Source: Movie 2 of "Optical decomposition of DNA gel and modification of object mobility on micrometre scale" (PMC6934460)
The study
The authors build gels from synthetic DNA and test how patterned light affects the gel and micrometre-sized objects in it. No cells are present. Y-shaped DNA motifs are crosslinked by linker DNA (L-DNA) carrying a dark quencher (BBQ-650), which absorbs red light and releases the energy as heat. Short single strands (Cap-DNA), which can bind the sticky ends of the Y-DNA, are also in the solution.

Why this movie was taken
It belongs to a set using different light shapes. From the file order and the frames, this is the letter N, projected with a 660 nm laser and a digital mirror device (about 559 W/cm² averaged over the pattern). Single-panel greyscale fluorescence of DAPI, which binds double-stranded DNA; DAPI signal can also be reduced by nearby quenchers. The red light is filtered out of the image. The sample is between a glass slide and a cover slip. 2 frames per second; printed clock 0 to 150 s. No scale bar; exactly when the light comes on is not stated.

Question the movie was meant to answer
Does DAPI fluorescence change during patterned irradiation, how, when, and where relative to the pattern?

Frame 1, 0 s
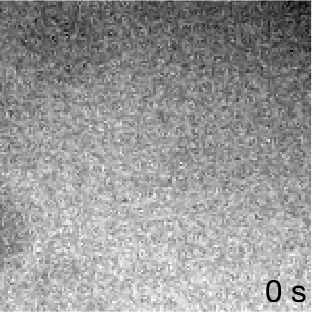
The gel is a crosslinked DNA network, apparently intact at this point, with no sign yet of a response to light. Three-armed Y-DNA forms its nodes, and L-DNA bridges them by pairing with their sticky ends. These short duplexes are the weak links: heat should melt them before the longer Y arms. Each L-DNA also carries its own heater, BBQ-650, which turns absorbed 660 nm light into heat. Cap-DNA competes for the same sticky ends, so once a link opens, a cap could occupy the Y-DNA end and keep L-DNA from rebinding.

The experiment asks whether heating in the shape of an N opens the network only where light falls. DAPI reports double-stranded DNA, but its reading is ambiguous. Melting or outflow of DNA, or weaker DAPI binding and emission when warm, would dim it, whereas departure of quencher-bearing L-DNA could brighten it.

At 0 s DAPI signal fills the field and no letter stands out from the noise, in the close-up either. The signal rises gradually from one side of the field to the other, with a dimmer patch at one edge, probably reflecting uneven gel thickness or density, or uneven excitation. Later changes must therefore be judged against this local baseline. The frame cannot show whether the laser is already on.

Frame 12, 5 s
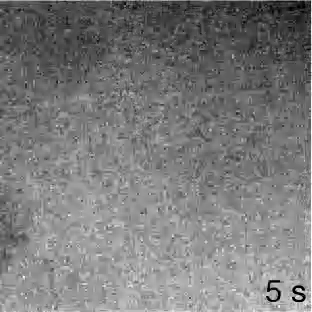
The DNA network gives no sign yet of opening in the shape of an N. DAPI signal is lower across the whole field, while the original gradient and the dim patch at the edge persist and no strokes or sharp boundary emerge. The fall is not gradual: about a tenth is lost within the first half second, the signal then wavers, and the 5 s frame alone is about a seventh dimmer than the frame before it.

Such steps, shared by the whole field, point to unsteady excitation or camera gain rather than to DNA. Melting of L-DNA links should follow the light pattern, and DAPI photobleaching should lower the signal smoothly. Slight warming of the whole sample cannot be excluded, but should also be smooth.

In water, heat spreads over tens of micrometres within milliseconds, so a lit region should be warm almost at once. Either the red light is still off, or it has only just come on and link opening has not yet changed DAPI signal enough to see. Any later response should be judged against neighbouring gel at the same moment.

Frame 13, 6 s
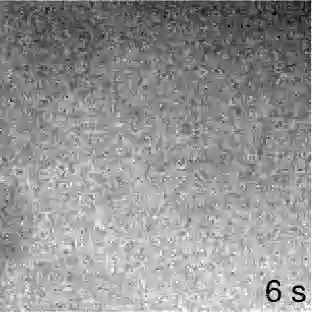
The DNA network still shows no opening confined to an N. DAPI signal rises across nearly the whole field within half a second, returning to the level it had before the dip at 5 s, while the original gradient and the dim patch at the edge remain. A faint brighter spot left of centre is no larger than the noise and does not form a stroke.

Such a fast, widespread recovery is hard to explain by link chemistry. L-DNA carrying the quencher would have to leave everywhere at once, yet strands need far longer to diffuse across distances this large, and heating by itself usually weakens DAPI emission. Bleached dye would not recover so fast either. A one-frame fluctuation in excitation or camera gain is the likely cause. Leakage of red light as the laser comes on is possible, but would be expected to favour the lit pattern.

Only contrast between neighbouring regions can report a response, and a difference of a few per cent would be lost in the noise of one frame.

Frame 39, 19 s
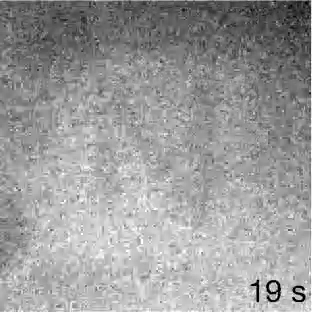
The DNA network is now responding in a patterned way: a square block of gel gains DAPI signal, and inside it the N appears as dimmer strokes. The block becomes detectable at about 6 to 8 s, and its rise extrapolates back to near 4 s. By 14 to 19 s the gel around the strokes has gained about 10% relative to gel outside the block, but the strokes only about 4%. The darker strip right of centre is the letter's right upright; the left upright and diagonal are also dim, although noise hides them in a single frame.

Heating alone would normally dim DAPI, as would loss of duplex, so the block's rise suggests that quenching is falling. Heated L-DNA links may be opening and separating BBQ-650 from the DAPI-stained arms, or the quencher may be bleaching in place. The build-up over several seconds is slower than heat spread and suits either.

The strokes respond less than the gel around them, so the light probably fills the square and leaves the N dark. If the strokes were lit instead, heat-weakened DAPI could hold them down, but the square would still need light of its own.

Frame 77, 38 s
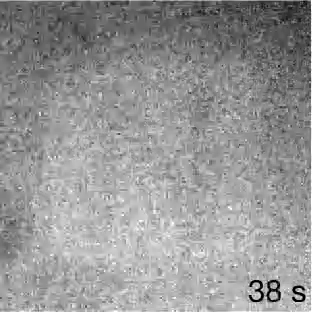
The response in the gel holds its shape through this interval. The square block stays bright, and the N inside it stays dimmer with no sustained loss of contrast. The gel around the strokes sits about 15% above its starting signal relative to gel outside the block, and the strokes about 7%, with little change from 20 s to 38 s. The left upright, diagonal and right upright keep their places, the right one being easiest to follow, and the block's borders do not move outward. The softer look of the 38 s frame is noise.

The steady plateau suggests that most of the early unquenching was complete by about 20 s, whether through opened L-DNA links or bleached BBQ-650. If freed quencher were spreading widely, the strokes and block borders should blur; they change little, so the change probably occurs largely in place or strand movement is still limited.

The strokes' smaller gain could come from heat or scattered light reaching them from the surrounding gel, or from some exchange of strands across their edges. Below the diagonal the signal has stopped rising and begins to slip, the first hint of an opposing loss such as duplex melting or DAPI bleaching. Nothing here shows that the gel has liquefied.

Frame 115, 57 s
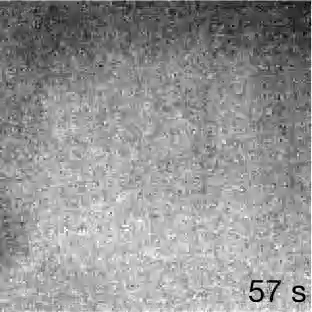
The gel within the N is catching up with the gel around it, so the letter fades while the square block remains. Relative to gel outside the block, the strokes climb from about 7% to 9% above their start, whereas the gel around them stops gaining and slips from about 15% to 13%. The left upright and diagonal have almost merged with their surroundings, being about 2% dimmer in the last few seconds. The right upright is still about 7% dimmer and is the darker strip faintly present at 57 s.

Two opposing processes probably set this course. Loss of quenching, through opened L-DNA links or bleached BBQ-650, still raises DAPI signal in the strokes but is largely spent around them. There a slower loss is taking over, such as melted duplex, freed Y-DNA leaving, or DAPI bleaching. Cap-DNA on freed sticky ends could help keep links open.

The block's borders stay put, so strands exchanged across them have not visibly widened the response. Why the right upright lags is unclear; uneven light or gel thickness would do it. Liquefaction remains unproven.

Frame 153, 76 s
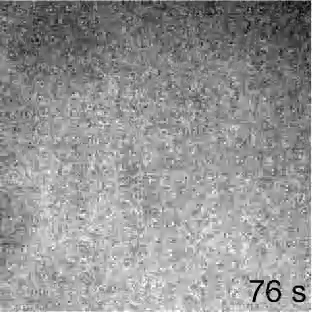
The gel's pattern reverses in this interval: the N turns from dimmer than its surroundings to brighter, beginning on the left. The left upright and diagonal match the neighbouring gel at about 60 s and are some 5% brighter than it by the low 70s, while the right upright is still slightly dimmer. The strokes barely change. Instead, the gel around them loses much of its early gain, falling from about 13% to below 5% above its start. The dimming at the lower centre is the wedge of gel between the left upright and the diagonal, back at its starting signal by about 70 s.

The early unquenching has therefore been overtaken, in the gel that responded first, by a loss of DAPI signal. Melting of DNA and outflow of freed Y-DNA would do this, with Cap-DNA hindering relinking; DAPI bleaching or returning quencher-bearing L-DNA could also contribute.

The order matters. If the strokes were the most strongly heated part, they should be first to lose duplex. The surrounding gel rises first and falls first, which fits light on the square around an unlit N. The laser switching off would instead be expected to relax the whole block together.

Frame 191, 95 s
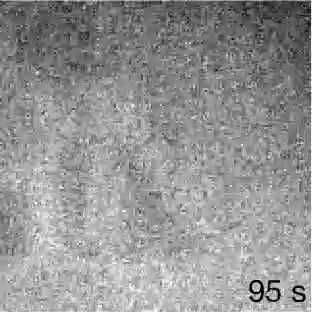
The gel around the N is now losing DAPI signal below its starting level, and the letter emerges as the gel that keeps its signal. The dim oblique band running down from near the centre is the wedge between the left upright and the diagonal, with the brighter diagonal along its upper side and the brighter left upright beside it. The upright dim strip further left lies outside the letter. The right upright also turns brighter than its flanks, at about 82 s, but remains faint.

Relative to gel outside the block, the surrounding gel falls from a few per cent above its start to several per cent below it by 95 s, and the wedge loses about 13%. The strokes slip only from about 7% to 4% above.

Removing quencher alone cannot push DAPI signal below its start. Duplex is probably being lost from the heated gel, by melting and by freed Y-DNA, perhaps capped, diffusing away; DAPI bleaching or quencher-bearing L-DNA collecting there could also contribute. Heat-weakened DAPI should appear within moments of the light coming on, so it does not explain a fall this late. Signal alone does not show liquefaction.

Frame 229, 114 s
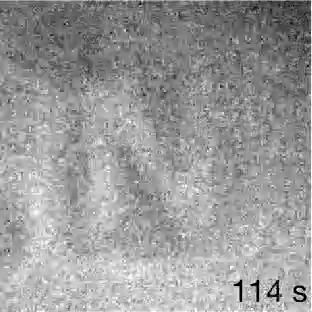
The gel now shows the N plainly, because the gel around it keeps losing DAPI signal. The left upright and the diagonal meet at the top, and a faint right upright joins the diagonal below. The dim oblique band broadens into a wedge between the left upright and the diagonal, and a second dim wedge opens above the diagonal. From 95 s to 114 s the surrounding gel drops from about 5% to more than 10% below its start relative to gel outside the block, the lower wedge to about a fifth below, while the strokes stay about 3 to 4% above theirs.

The letter is therefore mainly what has been spared, with only a small residue of its earlier gain. Duplex is probably leaving the surrounding gel as L-DNA links, and perhaps Y arms, melt and the pieces diffuse away. Bleaching of DAPI by red light is less expected, since DAPI does not absorb it, though damage by other routes is possible. Quencher collecting in the dim gel would need L-DNA to gather where it was earlier being lost.

The steady loss over tens of seconds suits strand release and transport better than heat spread. Melting to liquid remains unshown.

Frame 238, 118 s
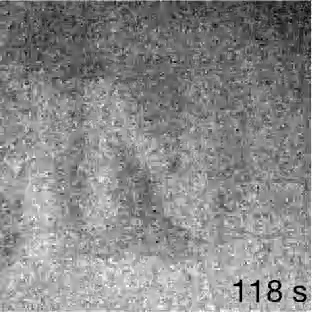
The gel keeps its letter-shaped difference, and the shape is now easier to read. The dim wedge between the left upright and the diagonal stays in place, with a straight diagonal border and an almost flat base just below the letter's foot; the right upright remains weak.

The wedge is also dimmer than the gel beneath it, a step too abrupt for the original gradient. The base is the lower border of the same square block that brightened early, so the dim strips beside the letter and the wedges within it are one region: gel inside the square but outside the strokes. It stands about 15% below its starting signal, whereas the strokes are within a few per cent of theirs. Loss of duplex from that gel, through melting and outflow of freed DNA, fits this best, although the projected light itself is not visible.

The bright band beyond the dim strip on the left lies outside the square, partly as an original bright margin around the dim patch at the edge. Four seconds is too short to see much change, but the surrounding gel is still dimming by about 0.5% per second, so the system has not settled.

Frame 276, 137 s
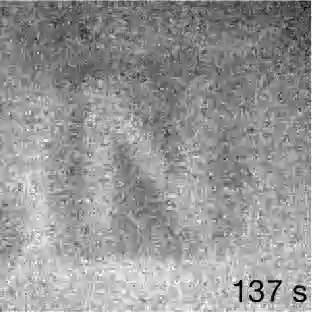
The gel around the N continues to dim at a steady pace, and the bright strokes stand out more sharply. The left upright and diagonal stay in place, and the right upright is now easier to follow because the strip along its outer side has darkened. This strip mirrors the one left of the letter, and dim gel also lies just below the diagonal's foot, above the flat lower border. Together they fill the square block around the strokes.

The surrounding gel falls from about 16% to about 24% below its start relative to gel outside the block, near 0.5% per second. The strokes also begin to lose, from about 1% above their start to about 2% below. Nothing here has come to balance.

A loss over the whole square except the strokes fits light and heat applied around an unlit N: links there melt, freed Y-DNA and L-DNA leave, and Cap-DNA may keep sticky ends from relinking. The strokes' late decline could come from heat conducted into them, from stray light, or from their own strands leaking into depleted gel. Gel outside the left border is brighter than at the start, which might be DNA moving out of the square. Liquefaction is still untested.

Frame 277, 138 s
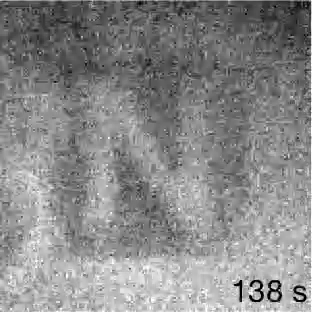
The gel did not measurably change state in this second; the N is only displayed more clearly. The 137 s frame was briefly brighter and lower in contrast than those around it, and by 138 s the previous contrast has returned. Both uprights and the diagonal can be traced, the right one now securely. Strands could hardly redistribute over these distances in a second, so the abrupt sharpening is a fluctuation of the image, not new link opening.

The dim gel is not a rim that follows the letter's outline. It fills a square: the strips along both outer sides, the wedges between the strokes and the band beneath the feet all belong to it, and it ends below at a flat border with brighter gel beyond. It is about a quarter below its starting signal relative to gel outside, and the strokes only about 3% below theirs.

A square with straight borders is unlikely to arise from L-DNA diffusing out of hot strokes, which should give a soft margin following each one. It fits better with duplex lost where a square light field heats the gel around an unlit N. DAPI alone cannot show whether the dim gel has become liquid.

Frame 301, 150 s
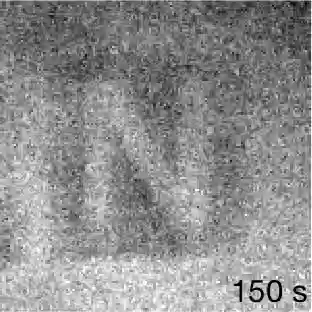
The gel holds its N to the end of the movie. Both uprights and the diagonal keep their places for 12 s without visibly widening. The surrounding gel reaches about 28% below its starting signal relative to gel outside the block, falling more slowly than before, and the strokes also decline, to about 5% below theirs. The contrast between them is therefore nearly steady, while both still lose DAPI signal.

Duplex loss around the letter may be slowing as less heated DNA and quencher remain there. The strokes' decline suggests that heat, stray light or outflow of their own strands now affects the spared gel too.

The dim gel runs straight across beneath the feet instead of curving around each one. Diffusing L-DNA should leave a softer margin, so the straight edge probably marks the limit of the projected field, with the N left dark inside it.

DAPI signal therefore does change in relation to an N, slowly and in place: the gel around the letter first gains and then loses signal, and the strokes follow more weakly. Melting and escape of DNA is a good explanation for the loss, but the movie shows neither the light itself, nor liquefaction, nor whether the change reverses.

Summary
Y-DNA nodes joined by L-DNA form the gel. Red light absorbed by BBQ-650 on L-DNA should heat and melt the short links, and Cap-DNA could then occupy freed sticky ends. DAPI reports duplex, but also responds to quenchers, temperature and bleaching.

The response has two phases, over a square block containing the N. From about 4 to 6 s the block brightens, and the N appears inside it as dimmer strokes: by 20 to 40 s the surrounding gel is about 15% above its start relative to gel outside, and the strokes about 7%. Then the surrounding gel loses signal. The contrast reverses at about 60 s for the left upright and diagonal and about 82 s for the right upright. By 150 s the surrounding gel is about 28% below its start and the strokes about 5% below.

Early loss of quenching followed by loss of duplex from the heated gel would explain this order. Liquefaction is not shown.

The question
DAPI fluorescence does change in relation to an N, with a reversal: the letter is darker than its surroundings until about 60 s and brighter afterwards. The late bright N is mainly spared gel, because the gel around it has dimmed; the strokes do not end above their own start. The dimming fills a square with straight borders.

The surrounding gel responds earlier and more strongly in both directions, so the light probably fell on the square and left the N dark. This is inferred, since the red light is filtered out and its exact onset is not stated. The companion movies showing a D and an A follow the same order: bright square with dark letter, then dark square with bright letter.

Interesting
First, the pattern is probably inverted, with the letter as the unlit part. I am fairly confident, because the square responds first and keeps straight borders. Imaging the red pattern, or projecting a lit N on a dark field, would test it.

Second, the same gel gains DAPI signal and later loses it, over times far longer than heat needs to spread. Loss of quenching, by link opening or quencher bleaching, may come first, with melting and outflow of DNA following. In a related gel-forming system with quenchers on Cap-DNA, DAPI signal rose under light and then fell at the beam centre under strong, long irradiation; the authors suggested denaturation (PMC5830774). That rise was ascribed to gel formation, so denser linking is another possibility here. Confidence is moderate; separately labelled L-DNA and Y-DNA and a gel without quencher would separate these.

Third, gel just beyond the left and upper borders ends brighter than it began, while gel to the right and below changes little. DNA escaping the square could collect there, but a drift in illumination could do the same; confidence is low. Tracking labelled Y-DNA across the border would test it.

